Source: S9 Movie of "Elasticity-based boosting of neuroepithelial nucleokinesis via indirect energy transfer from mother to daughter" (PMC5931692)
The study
The authors examine how neural progenitor cells in the embryonic mouse cerebral wall move their nuclei and cell bodies towards and away from the apical surface, and what mechanical conditions exist in the subapical space (within 10 µm of that surface), using live imaging, laser ablation and simulation.

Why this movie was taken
It is a mechanical test in a cultured, otherwise untreated E13 cerebral wall. Some cells carry the membrane marker LynN-mCherry, introduced by in utero electroporation; labelling is sporadic, so unlabelled cells and processes lie between the labelled ones. Single panel, en face optical section 5 µm from the apical surface, spinning-disk confocal. The grey scale appears inverted (dark = membrane label). A pulse of 365-nm laser is aimed at the centre of an M-phase cell's soma, presumably the large round outline in the middle; the caption says the target is circled in magenta. One frame per second, printed clock from -5 to 60 s, labelled before and after ablation. No scale bar is visible in the frames seen.

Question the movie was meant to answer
Does the targeted soma or its surroundings change in shape, size or position after the laser pulse, and if so how and how fast?

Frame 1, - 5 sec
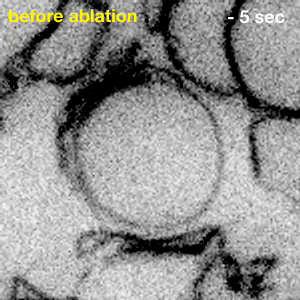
In the E13 cerebral wall, neural progenitors span from the ventricle to the outer surface, and their nuclei shuttle along this length with the cell cycle. They divide at the apical surface, where the soma rounds up; in other cells this is driven by a contractile actomyosin cortex working against internal osmotic pressure. Five micrometres below that surface, dividing somata share space with the slim apical processes of progenitors whose nuclei lie deeper. The laser pulse will test whether this packing carries mechanical load: disabling one soma could let compressed neighbours push inward, let tensed neighbours recoil outward, or change only the target.

The central cell, presumably the target, is still intact. LynN-mCherry traces a smooth, almost circular, continuous membrane, as expected for M phase, although no chromatin marker confirms the stage. Strongly labelled membranes, probably crowded processes of neighbours, curve along one flank, and a thin, flattened profile bows around the opposite side. Such moulding suggests that neighbours conform to the round soma and may be squeezed by it, but shape alone cannot distinguish stored compression from relaxed packing. The apparently empty areas presumably hold unlabelled cells and processes, so the soma is probably confined on all sides.

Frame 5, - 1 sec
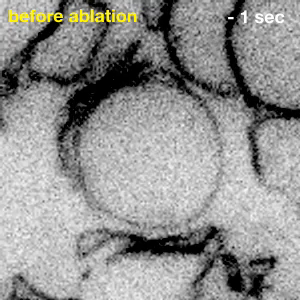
The tissue holds steady over these four seconds before the pulse. The presumed mitotic soma keeps its round outline and size, and the labelled membranes packed along its flank, the flattened profile on the opposite side and the neighbouring somata keep their places, with only small jitter in the outlines between seconds.

Mitotic rounding, cytokinesis and nuclear migration generally unfold over minutes or longer, so little net movement is expected in so short a window. Stillness does not mean the cells are unloaded: the soma's outward pressure and cortical tension could be exactly balanced by neighbours pressing or pulling on it, and a relaxed packing would look the same. The interval therefore leaves the question of stored compression open, but it sets the baseline: a clear, directed displacement within seconds of the pulse would be hard to attribute to drift or to the tissue's ongoing movement.

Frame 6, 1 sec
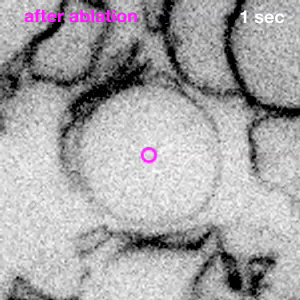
The targeted soma yields within the first second without bursting, and cells around it start inward with it. The mark at its centre confirms that the large round cell is the target. Its outline is still close to circular, but the membrane of its open flank, which faces unlabelled cells on the side away from the labelled bundle, has drawn in by about 2–3% of the soma's diameter. The flattened profile has advanced by about 2%, and the somata beyond the bundle and beside the open flank by about 1%. These shifts are small but several times larger than the jitter seen before the pulse, and they point toward the target. They fit a soma losing its ability to resist its surroundings, probably as damage weakens its cortex or lets internal pressure leak away. Nothing recoils outward, as neighbours held under tension by this soma might.

The target's LynN-mCherry weakens, and so do the membranes packed along its flank. The whole field also becomes fainter in this frame, including cells far from the pulse, though the target's interior changes most. Part of the dimming is therefore an imaging change and part probably local bleaching, so it does not show membrane rupture.

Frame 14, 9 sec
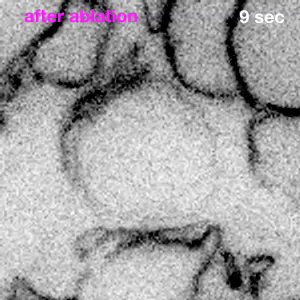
The targeted soma gives way in a quick first step and then more slowly, and its neighbours move into the space without any burst. Most of this interval's movement is over by 3 s: the flattened profile has then advanced about 4% of the soma's original diameter, reaching about 5–6% by 9 s. The distance from the bundle's inner margin to the profile, across the target, has shrunk by about 7%. The membrane of the open flank becomes faint and interrupted by 4–5 s and lies about 5% further in. The profile loses its concave bow and flattens, its two membranes travelling together, and the somata beyond the bundle and beside the open flank shift in by about 2–3%. Such a fast, coordinated approach suggests that the rounded cell had been holding compressed neighbours back, probably through cortical tension and internal pressure that are now failing.

The contrast of LynN-mCherry along the target's open flank falls to about a third of its starting level, mostly within 5 s, while the membrane of the soma beyond the bundle keeps its contrast. Damage to the target's membrane, bleaching or tilting out of focus could each contribute. No neighbour clearly recoils outward.

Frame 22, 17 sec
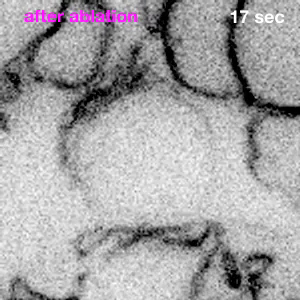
The fast step is over, but the space around the damaged soma keeps closing at a slow, steady pace, so the cell is neither collapsing nor holding its ground. The span between the bundle and the profile shortens by about 3% of its original length in these eight seconds. The larger share comes from the bundle's inner margin, which advances by about 2% of the soma's diameter, while the soma behind it edges in by about another 1%. The profile also creeps forward by a little over 1% and is now almost straight. Along the open flank, only the shoulder nearest the bundle draws in slightly further; the rest of that membrane stays put.

A rapid shift followed by slow creep fits stored compression that is partly released at once and then limited by viscous drag among packed cells, or by slow loss of the target's contents. The target's remaining contents and cortex probably supply the resistance.

The target's LynN-mCherry is faint on its open flank and near the profile, so shrinkage there is hard to follow, and membrane loss cannot be separated from bleaching or focal drift. No neighbour recoils outward.

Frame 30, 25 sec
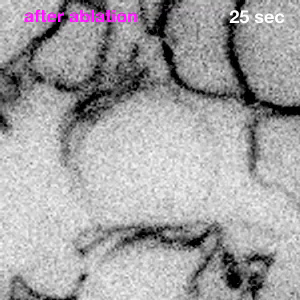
The cells around the damaged soma go on creeping inward, too slowly to stand out from second to second but steadily enough to show over the eight seconds. The span between bundle and profile loses about another 3% of its starting length and is now about 13% shorter than before the pulse. The bundle's inner margin accounts for most of this, advancing by about 2% of the soma's diameter, with the soma behind it following by about 1%. The profile moves about 1% and begins to arch faintly toward the target, instead of cupping it as it did at the start.

The target's open flank does not join in: its faint membrane, visible intermittently, for instance at 18 and 24 s, stays in much the same place and still curves outward. The soma is thus being narrowed mainly along one axis, between the bundle and the profile. This fits compressed neighbours continuing to relax against a weakened but still resisting cell, although continued leakage from the target would let them in at the same pace.

Because the faint arc keeps reappearing, at least part of that membrane probably persists. Still no bordering neighbour recoils outward.

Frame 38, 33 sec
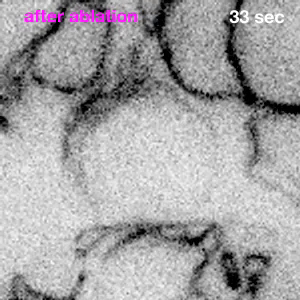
The neighbours keep advancing on the damaged soma, with no sudden collapse and no re-rounding. The bundle's inner margin and the profile each move in by about 1.5% of the soma's diameter, and the span between them is now about 16% shorter than before the pulse. The profile has clearly reversed its curve and bulges toward the target, as if the cell beneath it were recovering a shape that the mitotic soma had dented. The soma beyond the bundle also advances by about 1%.

The target's open flank, traceable at 28–30 s and again at 32 s, remains a smooth, outward-curving arc in nearly the same place. A cell that had lost its contents under pressing neighbours would be expected to buckle there. Remaining cytoplasm, perhaps with some surviving cortex, therefore probably still carries load.

The bundle broadens as it moves, its separate strands blurring together by 33 s. Processes spreading into the freed space would do this, as would a small focal shift. No bordering neighbour recoils outward; a large soma further off has slipped only 2–3% away since the pulse, too slowly for recoil.

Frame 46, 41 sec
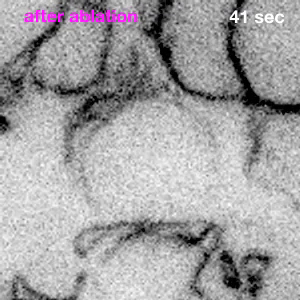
The space held by the damaged soma is now closing somewhat faster than over the preceding twenty seconds, so its surroundings have not reached a balance. The span between bundle and profile shortens by about 5% of its original length in this interval and is about a fifth shorter than before the pulse. The bundle's inner margin advances by nearly 3% of the soma's diameter, and the profile and the soma beyond the bundle by about 2% each. A simple elastic recoil would slow steadily, so the target is probably still losing volume or strength, which would let the neighbours follow; active pushing by the neighbours is not excluded.

The target's open flank is traceable at 36–38 s and again at 41 s and is still convex, but its shoulder nearest the bundle has drawn in a little further. The contents still resist buckling, and nothing suggests that the cell is regaining its rounded state.

By 41 s the bundle's strands separate into a strong outer membrane and a fainter one nearer the target. The blur at 33 s may therefore have been partly focus or noise, but the bundle's inward movement is real. The inner line could be the target's own membrane or a neighbouring process.

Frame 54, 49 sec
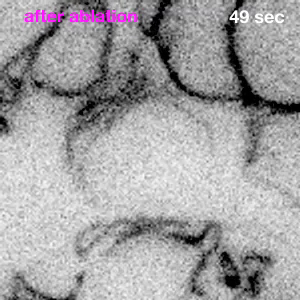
The neighbours press on at much the same pace, and the damaged soma now begins to yield along its open flank as well. The span between bundle and profile is about a quarter shorter than before the pulse. Over these eight seconds the bundle's inner margin advances by nearly 3% of the soma's original diameter and the profile by about 2%, while the soma beyond the bundle moves about 1%. The profile arches more strongly toward the target.

The membrane of the open flank, visible as a faint arc at 42 s and again at 46–49 s, lies about 2% further in and is flatter than before. A rounded cell keeps its membrane bowed by internal pressure, so this flattening suggests that pressure inside the target is falling further. The nearest neighbour on that side barely follows, so the opening gap is presumably filled by unlabelled processes.

More than half of the total narrowing has thus come after the first ten seconds, which fits slow deflation of the target with compressed neighbours filling the space better than a single brief recoil. Bundle strands blur at 44 s and sharpen again by 46–48 s, which is probably focus or noise. No bordering neighbour recoils.

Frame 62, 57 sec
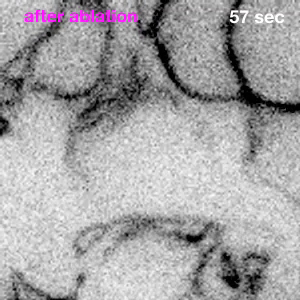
The surroundings of the damaged soma are still moving in almost a minute after the pulse, but more slowly than in the preceding sixteen seconds. The span between bundle and profile shortens by only about 2% of its original length, to about 27% below its starting value. The profile and the soma beyond the bundle each advance by between 1 and 2% of the soma's diameter. The bundle's inner margin advances least and has almost stopped by 57 s. There is no rupture, sudden collapse or re-rounding.

The target's open flank is traceable at 50–53 s, more faintly at 54–56 s, and is almost lost in noise at 57 s. Near the bundle it now runs almost straight rather than as a rounded arc, consistent with lower pressure inside. Because this membrane has faded and returned repeatedly, its last loss is not evidence of rupture.

The response so far is a quick inward step followed by sustained creep. This fits neighbours compressed by the rounded soma and released as it weakens and shrinks, although shrinkage of the target could itself have drawn them in. Cells and contents may also have moved along the apical–basal axis, which a single en face section would miss.

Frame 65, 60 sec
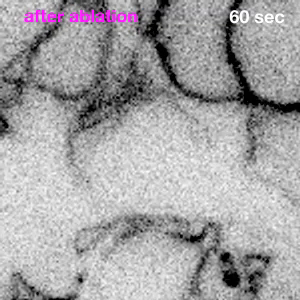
The damaged soma ends the minute narrowed and no longer round, having neither burst nor recovered, and its surroundings have nearly but not fully stopped. In these last three seconds the profile still edges in by under 1% of the soma's diameter, while the bundle's inner margin holds still. The membrane of the open flank, almost lost at 57 s, is traceable again on the shoulder at 58 s and 60 s as a faint, nearly straight line. The thin membrane continuing along the target's other side from the bundle, probably its opposite edge, also persists. That supports reading the 57 s fading as noise rather than rupture.

Since the pulse, the profile and the bundle have each moved in by about 14–15% of the soma's original diameter and the soma beyond the bundle by about 10%, narrowing the space between bundle and profile by more than a quarter. This fits neighbours compressed around a mitotic soma that resists them until it is damaged. Active or osmotic shrinkage of the target could produce the same movement, though, and one cell without a sham pulse cannot separate them. The lack of outward recoil by bordering cells gives no support to strong tension transmitted through the soma.

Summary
In the embryonic cerebral wall, an M-phase progenitor rounds up near the apical surface among neighbouring somata and slim processes. In other cells, rounding relies on cortical tension and internal pressure (PMC7423972). Before the pulse (−5 to −1 s), the target was nearly circular, and a flattened profile bowed around it. Afterward it did not burst, but it gave way in two phases. Within 3 s the space between the profile and the labelled bundle narrowed by about 6%, and the target's LynN-mCherry outline faded. From 9 s onward that space kept closing at about 0.4% per second, a little faster between 33 and 49 s and slower in the last ten seconds, to about 28% below its starting width at 60 s.

The profile and the bundle's inner margin each advanced by about 14–15% of the soma's original diameter, and the soma beyond the bundle by about 10%. The membrane of the target's open flank moved in by about 5% in the first 9 s, then stayed put until about 40 s, when it began to flatten and draw in further. This fits neighbours compressed around a load-bearing mitotic soma and released as it fails. The quick step looks like recoil; the long steady phase suggests viscous drag, continuing loss of the target's volume, or both.

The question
Yes, clearly, for both target and surroundings. They began to move inward within 1 s, quickly for about 3 s and then slowly for the rest of the minute. The target lost its round outline and narrowed, mainly between bundle and profile; its faint membrane near the profile prevents an accurate area. No bordering neighbour recoiled outward. This supports compression held back by the mitotic soma, rather than strong tension pulling outward. Shrinkage of the target pulling neighbours in is not excluded by one cell, one optical section and no sham pulse. Two companion movies of the same study agree that the soma fails. A similarly ablated M-phase cell stained with FM4-64 crumples within about 20 s while surrounding cells move in. Another, imaged in depth, pushes a protrusion out through the apical surface from about 10 s, a route for lost volume that this section could not show.

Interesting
1. The flattened profile reverses its curvature: it cups the target before the pulse, is nearly straight by 9–17 s and bulges into the freed space by about 30 s. Dented neighbours may store elastic strain. The movement is clear, its cause less so. Ablating after inhibiting actomyosin, with volume imaging, would test passive recoil against active protrusion.

2. The inward response is uneven: large at the profile and bundle, about 6% at the soma between the bundle and the open flank, and only 1–2% at the neighbour facing that flank, while a large soma further off drifts about 3% away. Local packing or stiffness may direct relaxation. I am moderately sure, because structures at the field's corners stayed in place, which argues against whole-field drift; displacement mapping across many targets would test it.

3. The target's outline loses most of its LynN-mCherry contrast within about 5 s, while the soma beyond the bundle keeps its own, yet a membrane arc persists to the end. Damage may release contents without removing the whole membrane, but bleaching or defocus could contribute, and part of the first-second dimming affects the whole field. Confidence is low; a cytosolic dye, a permeability dye and a low-power sham pulse would separate these.

